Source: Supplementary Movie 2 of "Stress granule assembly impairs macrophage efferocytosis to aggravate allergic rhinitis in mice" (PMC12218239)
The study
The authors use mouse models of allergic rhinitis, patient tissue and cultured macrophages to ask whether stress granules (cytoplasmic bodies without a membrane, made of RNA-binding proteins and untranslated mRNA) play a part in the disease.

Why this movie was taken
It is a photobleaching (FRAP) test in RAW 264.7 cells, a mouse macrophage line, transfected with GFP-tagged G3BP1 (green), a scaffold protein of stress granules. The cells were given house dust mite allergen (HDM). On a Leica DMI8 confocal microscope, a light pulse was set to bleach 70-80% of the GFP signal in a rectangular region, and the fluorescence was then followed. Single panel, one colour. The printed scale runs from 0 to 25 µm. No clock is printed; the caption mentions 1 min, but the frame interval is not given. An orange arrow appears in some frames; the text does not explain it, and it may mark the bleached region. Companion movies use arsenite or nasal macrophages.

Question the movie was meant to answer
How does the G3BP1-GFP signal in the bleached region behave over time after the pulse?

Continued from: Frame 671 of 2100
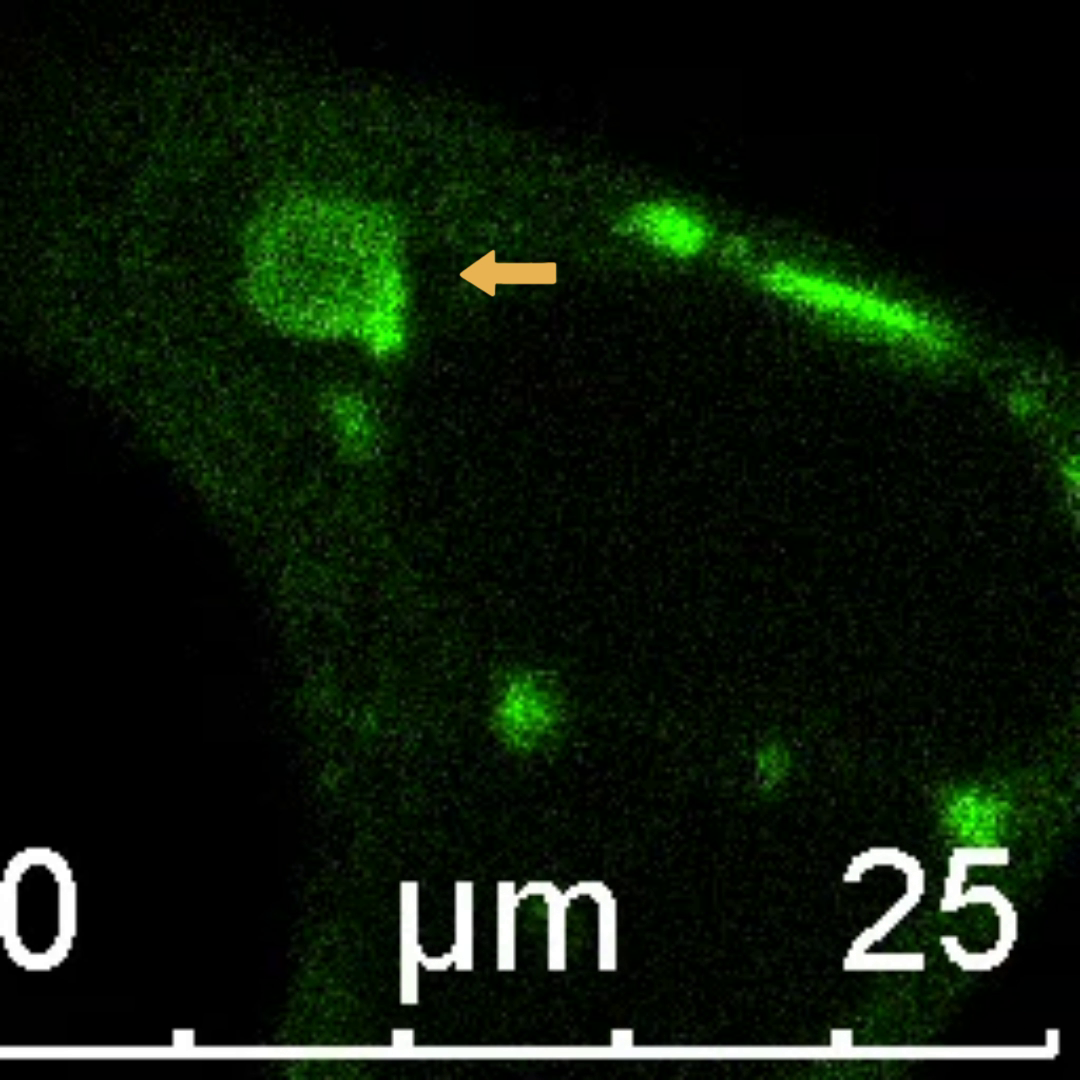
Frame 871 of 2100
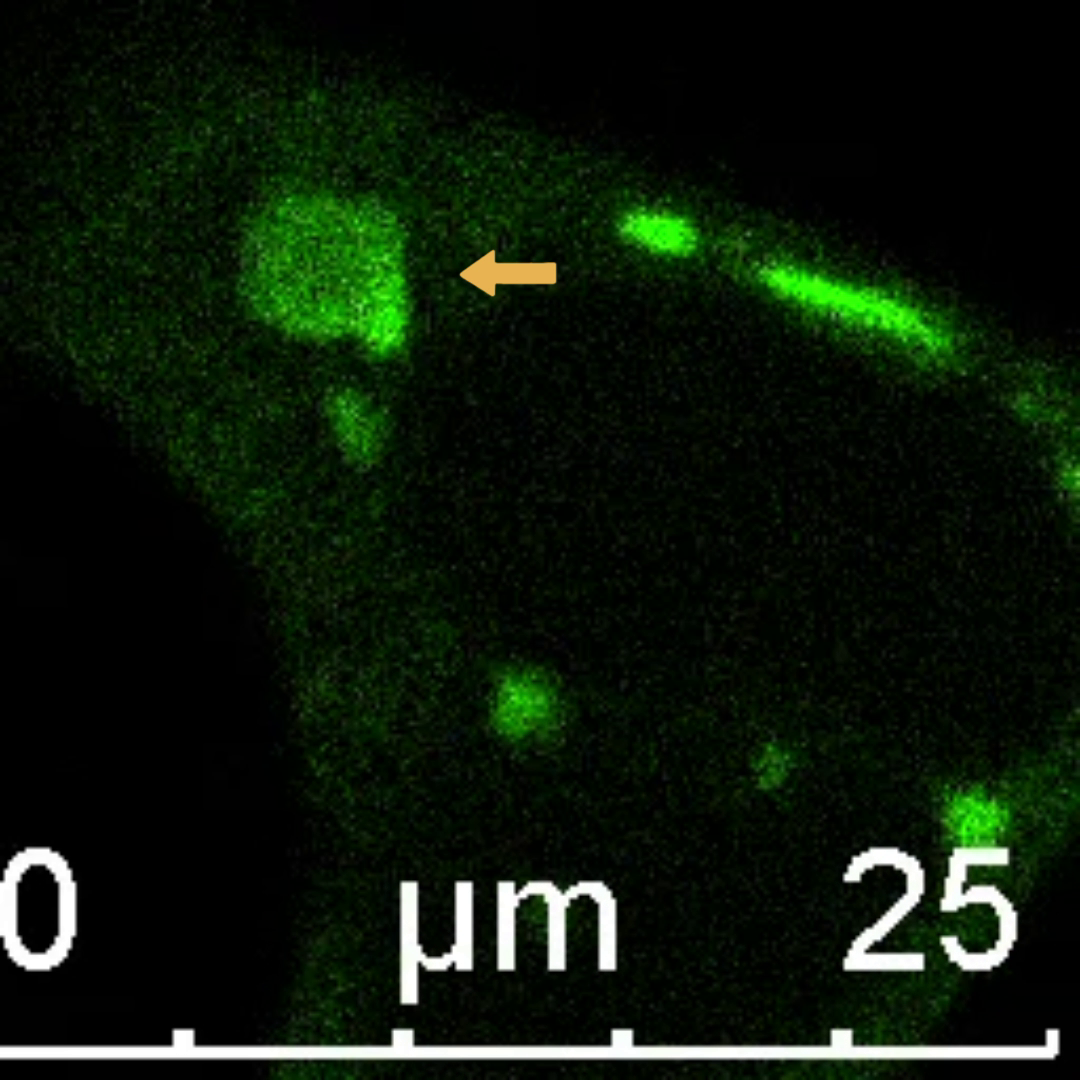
The bleached granule is still gaining fluorescent G3BP1 across its body, about a tenth over this interval. The former rim can no longer be told from the centre along most of the edge. The bright band facing the nucleus now stands out less, but because the body brightens toward it: the inside of the corner itself holds a steady signal. A corner draining its spared copies into the rest would have dimmed, so either it is slow to mix, or its losses are balanced by fresh copies from the cytosol. My suggestion that G3BP1 is held more tightly there therefore stays open.

The gain is gradual, as expected when the remaining dark copies leave slowly, and the granule is still well short of its starting brightness. It keeps its angular outline despite this turnover. The nearby granule at the cell edge has slid a few tenths of a micrometre along the edge, away from the rod, and lost its tapered end, either by rounding up or by shifting in the focal plane. Granules can thus shift slightly without merging or dissolving.

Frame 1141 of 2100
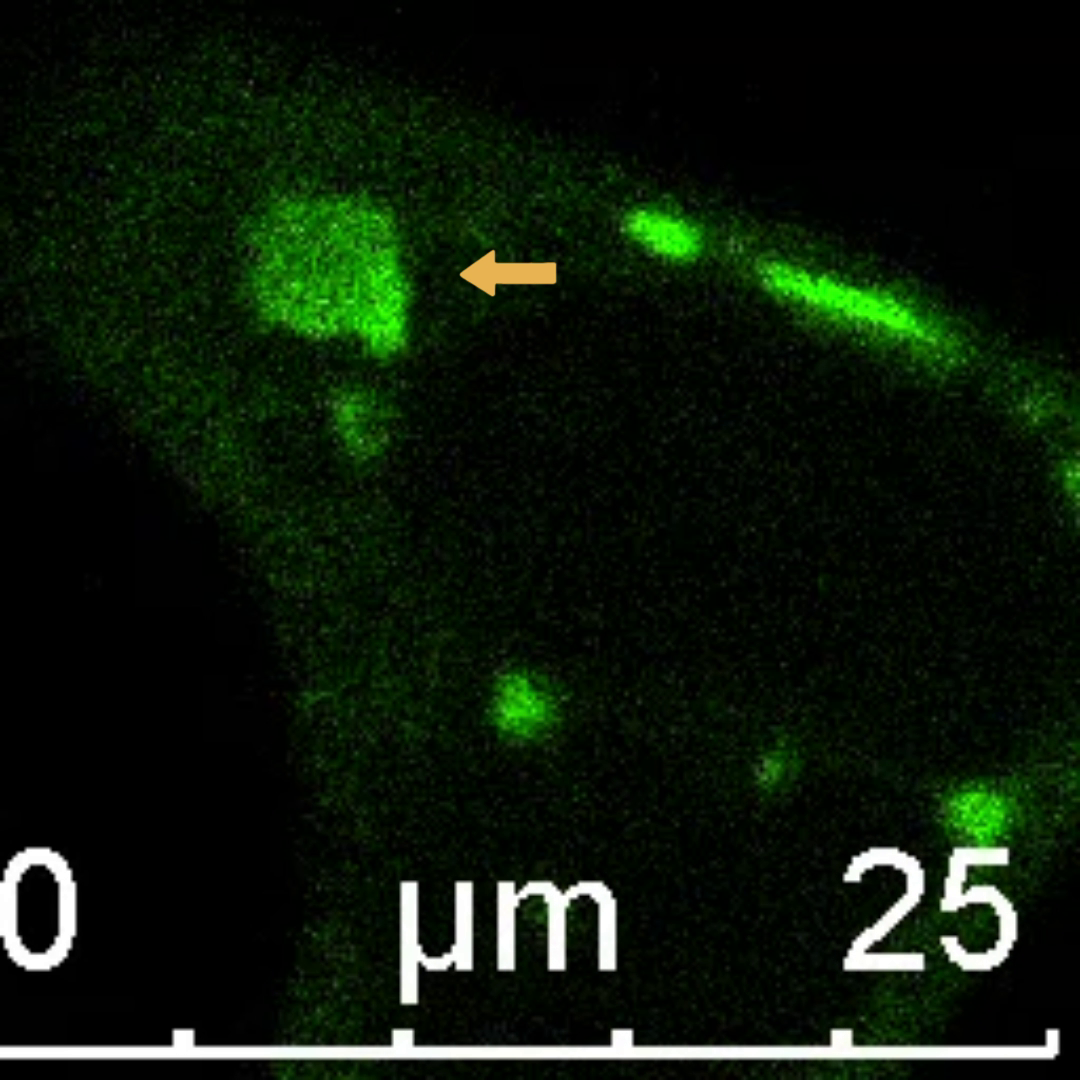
The bleached granule is still exchanging G3BP1: its interior brightens by about another tenth over this long interval, spread across the whole body rather than moving in from the edge. With the rim-to-centre difference gone, diffusion into the centre is not the main limit. What remains may depend on slow release of dark copies from RNA and partner proteins, or on a shrinking difference between granule and cytosol in the fraction of G3BP1 that is still fluorescent.

The corner toward the nucleus blends further into its surroundings but remains brightest, so a denser or slower-exchanging part there is still possible. The granule has not regained its starting brightness.

The small granule nearest the target continues a slow fading that began early and now amounts to about a fifth of its signal. It could be losing G3BP1, taking in dark copies released from the target, or drifting out of focus. The other granules hold their signal over this interval, which argues against general imaging bleaching as the main cause.

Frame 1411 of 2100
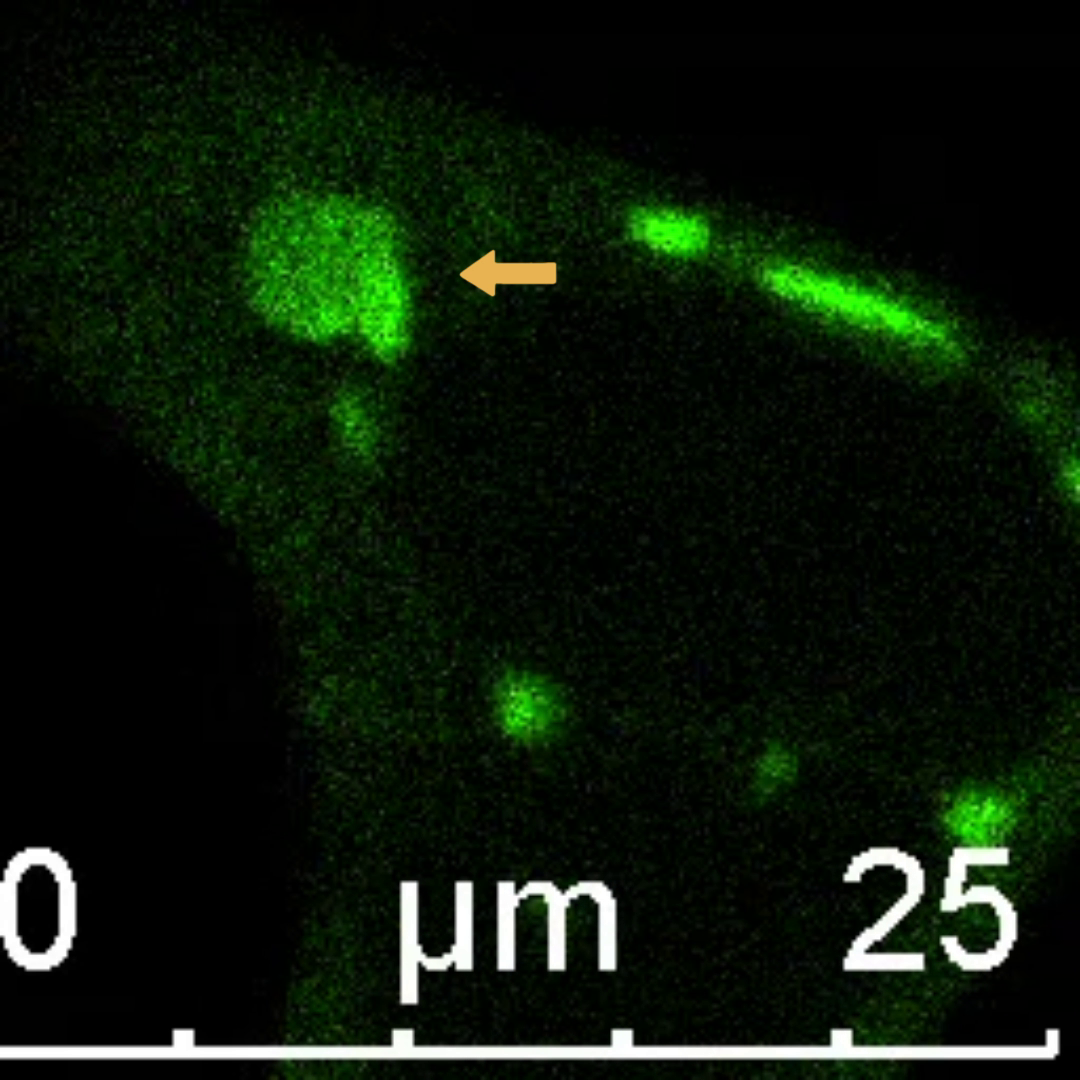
The bleached granule approaches a plateau without quite reaching it: its interior gains only about 4% over this interval, in a slow rise larger than the flicker between images, and stays well below the pre-pulse level. Exchange may be continuing, but as the fluorescent fraction becomes similar in granule and cytosol, swapping molecules no longer changes brightness. A fraction bound too tightly to leave on this timescale would also stop recovery short. The cytosol helps separate these: it has lost only about a seventh of its pre-pulse signal, while the granule's interior is still more than 40% down. A depleted supply alone would not leave so large a gap, so slowly released or tightly held dark copies probably contribute.

The band facing the nucleus has stopped blending in: it stays brighter than the body by about the same margin throughout. Free mixing should have kept erasing that difference, so this supports the idea that G3BP1 there is slower to exchange or to mix with the rest. It could also be a separate granule pressed against the bleached one, sharing little material with it.

The small granule below fades a little further without dissolving; exchange with bleached copies or slight focal drift could explain that.

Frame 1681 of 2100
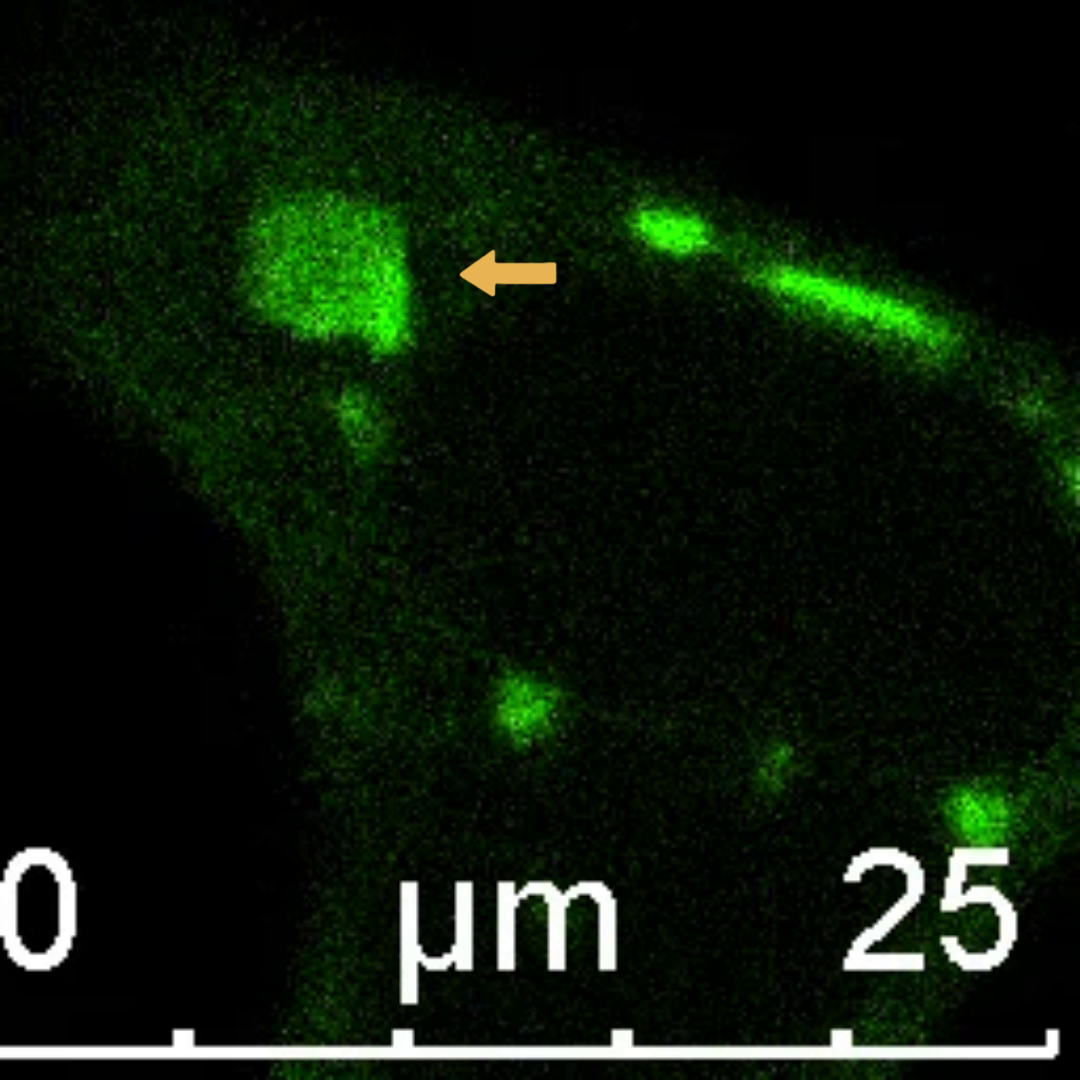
The granule still gains a little fluorescent G3BP1: its interior rises by another 4% or so, a slow trend that shows only across many images because each one flickers by about 2%. It remains well below the pre-pulse level. Exchange that continues now swaps molecules with very little net gain of fluorescent copies, as expected if the last dark copies leave very slowly. The cytosol is steady and only about a seventh below its starting signal, so a depleted pool can account for part of the shortfall but not most of it.

The band facing the nucleus looks more merged with the interior in some images and more set apart in others, but this is flicker: on average its excess over the body has not changed. The lower corner stays brightest, so slower-exchanging or slower-mixing G3BP1 there remains plausible, and a separate abutting granule cannot be excluded.

The neighbouring granules persist, the faint one below and the round one beneath the nucleus staying somewhat dimmer than at the start, so the cell shows no sign of disassembling its granules.

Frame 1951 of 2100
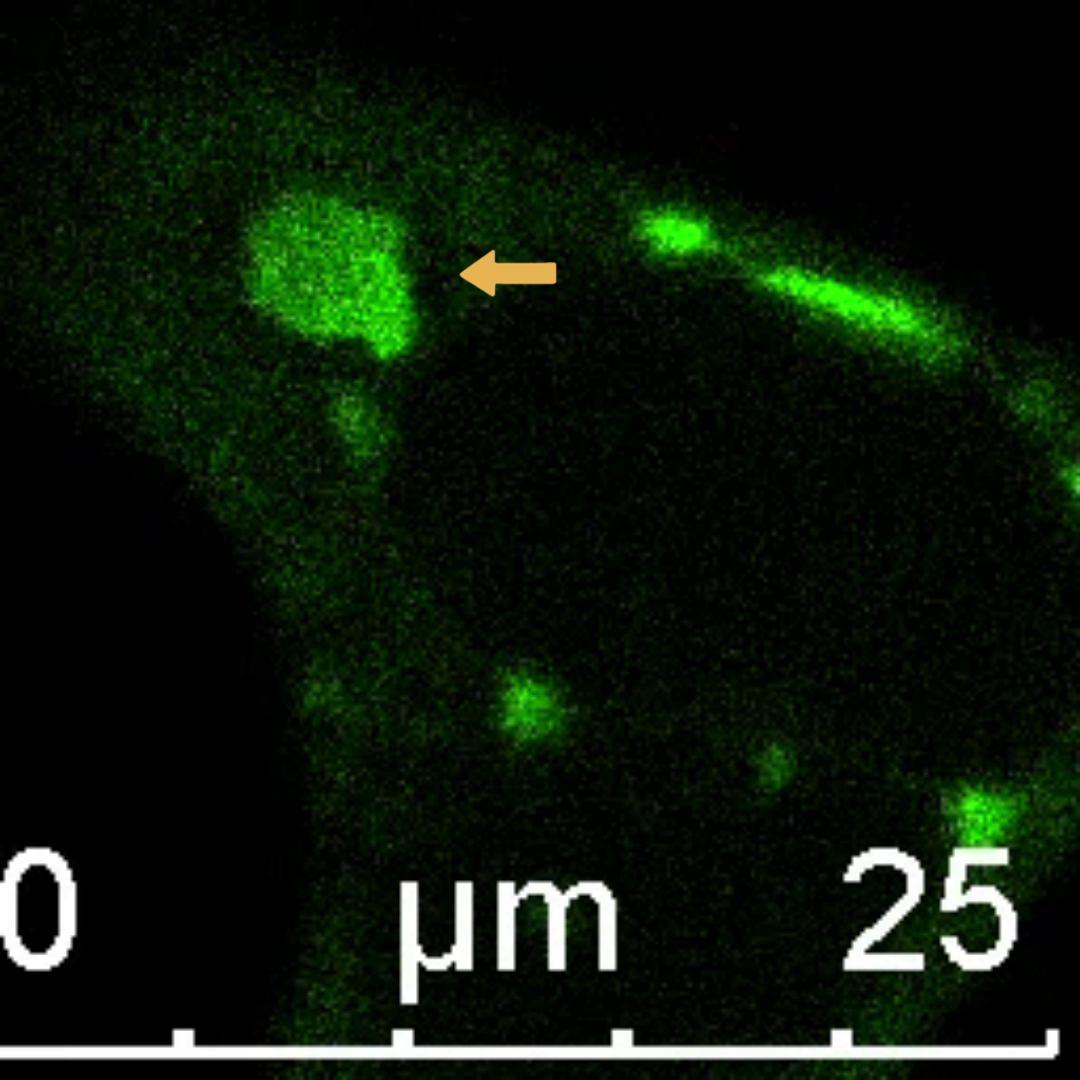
The bleached granule creeps up by a further 3% or so and is close to level: its G3BP1-GFP signal is several times that of the surrounding cytoplasm but little more than half its pre-pulse level. Most of the visible refilling came early, so the readily exchanging G3BP1 has probably been largely replaced. What is still missing is probably mostly dark copies that leave very slowly or not at all, with a smaller share from fluorescent G3BP1 lost from the whole cell.

The band and lower corner facing the nucleus remain brighter than the rest, with no steady fading. Thicker or denser material there is now a weak explanation: before the pulse, as far as clipping allows one to tell, the corner was only slightly brighter than the body, whereas it is now about half again as bright. The pulse spared part of it, and the difference has not been erased, which argues against free mixing throughout the granule.

The granule keeps its bulk and position, and its neighbours persist, so the G3BP1 turnover seen earlier took place within a lasting assembly. Without an untreated comparison, that mobility cannot be attributed to HDM.

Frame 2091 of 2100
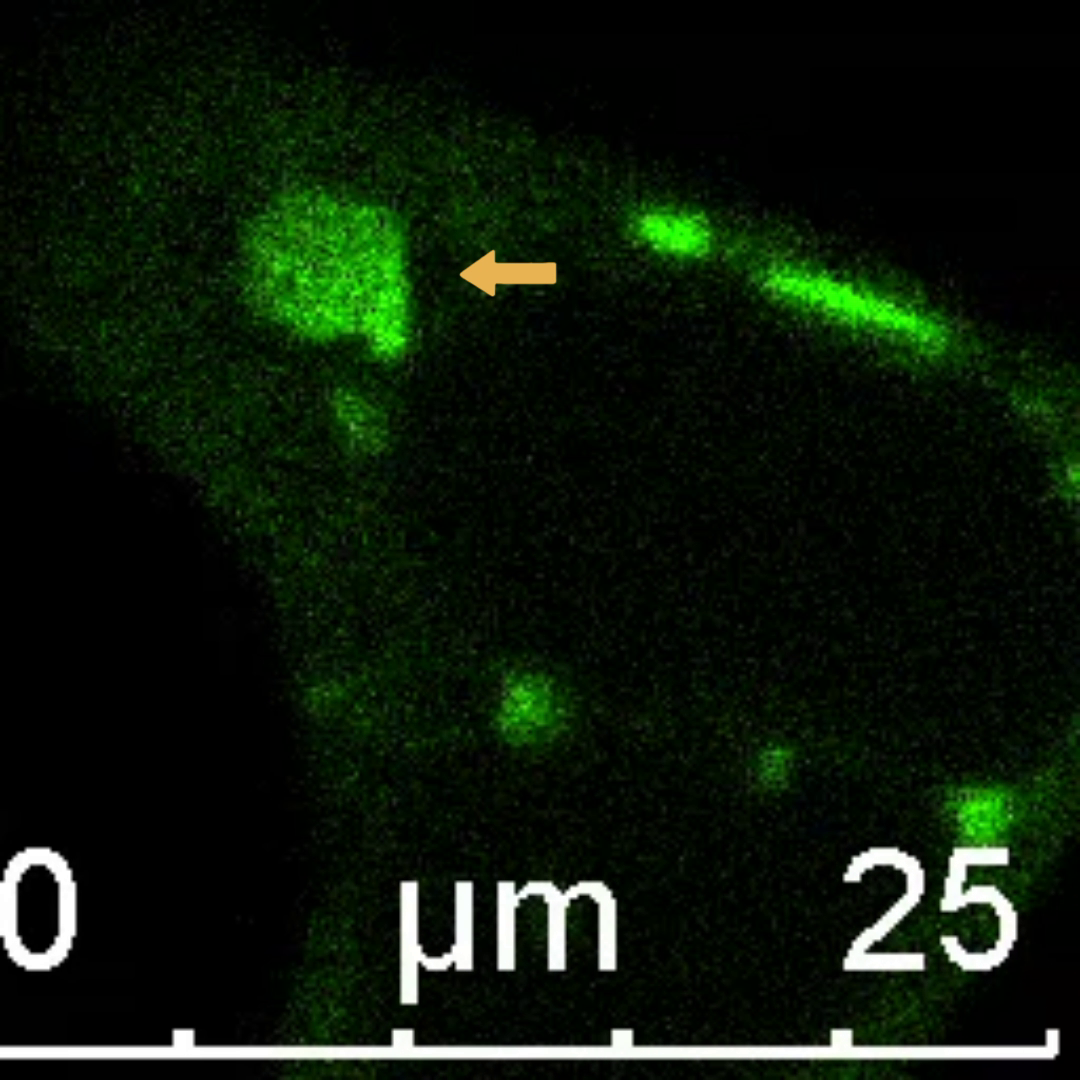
The bleached granule ends the movie at its plateau: it shows no measurable net gain or loss of G3BP1-GFP over this last stretch, and its interior holds little more than half its pre-pulse signal. About half of what the pulse removed has returned. The corner toward the nucleus stays brightest, so bright and dark copies never fully evened out there.

The rest of the cell helps with the question I had left open. If all granules exchanged freely with one cytosol depleted by the pulse, all should end at a similar fraction of their starting signal. The cytosol and the brightest neighbours are down by about 7 to 16%, though clipping hides some of the neighbours' loss; the small granule beside the target and the round one beneath the nucleus are down by about a fifth to a quarter, from dark copies entering, imaging bleaching or focal drift. The target is down by at least 40%. Pool depletion and bleaching by the imaging light are therefore real but too small, which favours a slowly exchanging or tightly held fraction in the target.

Overall, the granule is a lasting assembly in which part of the G3BP1 is mobile. The true size of that part needs an unclipped baseline, and its rate needs the frame interval.

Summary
G3BP1-GFP in this HDM-exposed macrophage sits in two pools: a dilute cytoplasmic one and dense granules around the nucleus. In other cells, G3BP1 condenses with untranslated mRNA through many weak contacts, and molecules exchange with the cytosol while the granule persists. No clock is printed, so times are frame numbers; each acquired image is held for ten frames, giving ten images before the pulse and 200 after. Up to frame 91 the granules kept their form, while smaller ones faded by about a tenth, probably from the imaging light. By frame 101 the pulse had removed at least 85% of the signal in the largest granule's interior, leaving a partly bleached rim. The interior then brightened almost evenly across its depth, a little faster beside the nucleus: about twice the cytoplasmic level by frame 181 and nearly three times by 401. By frame 671 most of the rim-to-centre difference had gone. Gains kept slowing, to a creep from frame 1141 to about 1951 and a plateau at frame 2091. Fluorescent G3BP1 probably entered from the cytosol, and locally from parts the pulse spared, as dark copies left. The granule kept its place and angular outline, so molecules turned over within a lasting assembly.

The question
The bleached region regains G3BP1-GFP gradually, quickly at first and then slowly, and incompletely. About half of the lost signal returns, and half of that gain is reached by about frame 440, some 34 images after the pulse. The loss shows at frame 101, refilling at frames 181, 401 and 671, the slow creep to about 1951, and the plateau at 2091. The movie clearly answers how the signal behaves: part of the G3BP1 is mobile. It answers only partly what that means. Clipping before the pulse hides the true baseline, so the returned fraction is approximate, and without the frame interval no half-time in seconds follows. Depletion and imaging bleaching contribute to the shortfall, but the cytosol ends only about 15% down while the granule's interior is down at least 40%, so a slow or tightly held fraction is likely. That would differ from arsenic-stressed U2OS cells, where one study found almost no immobile G3BP1 [PMC4344486]. One treated cell cannot show an HDM effect, and an arsenite-treated RAW cell in a companion movie also recovers slowly and incompletely.

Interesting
First, the granule's corner facing the nucleus stays brightest from frame 101 to frame 2091. The pulse spared part of it, and before the pulse it was probably only slightly brighter than the body, so slow mixing within the granule, or a separate granule pressed against it, explains this better than thickness. I am fairly sure of the pattern and moderately sure that mixing is slow. Bleaching only that corner, with three-dimensional imaging and an unclipped signal, would test this.

Second, the interior refills nearly evenly rather than from the edge inward. This suggests that release from RNA and partners, not travel through the granule, limits exchange, which sits uneasily with the slow mixing at the corner unless the corner is a distinct domain. Supply from above or below the focal plane could mimic it. Bleaching spots of different sizes would help: recovery limited by release should not depend on spot size.

Third, the large granule stays angular although its G3BP1 turns over. RNA or slow partner proteins could form a scaffold that resists rounding, or surrounding structures could confine it. The shape is clear; the cause is a guess. Comparing G3BP1 recovery with that of labelled mRNA, and disrupting the cytoskeleton, would help separate these.

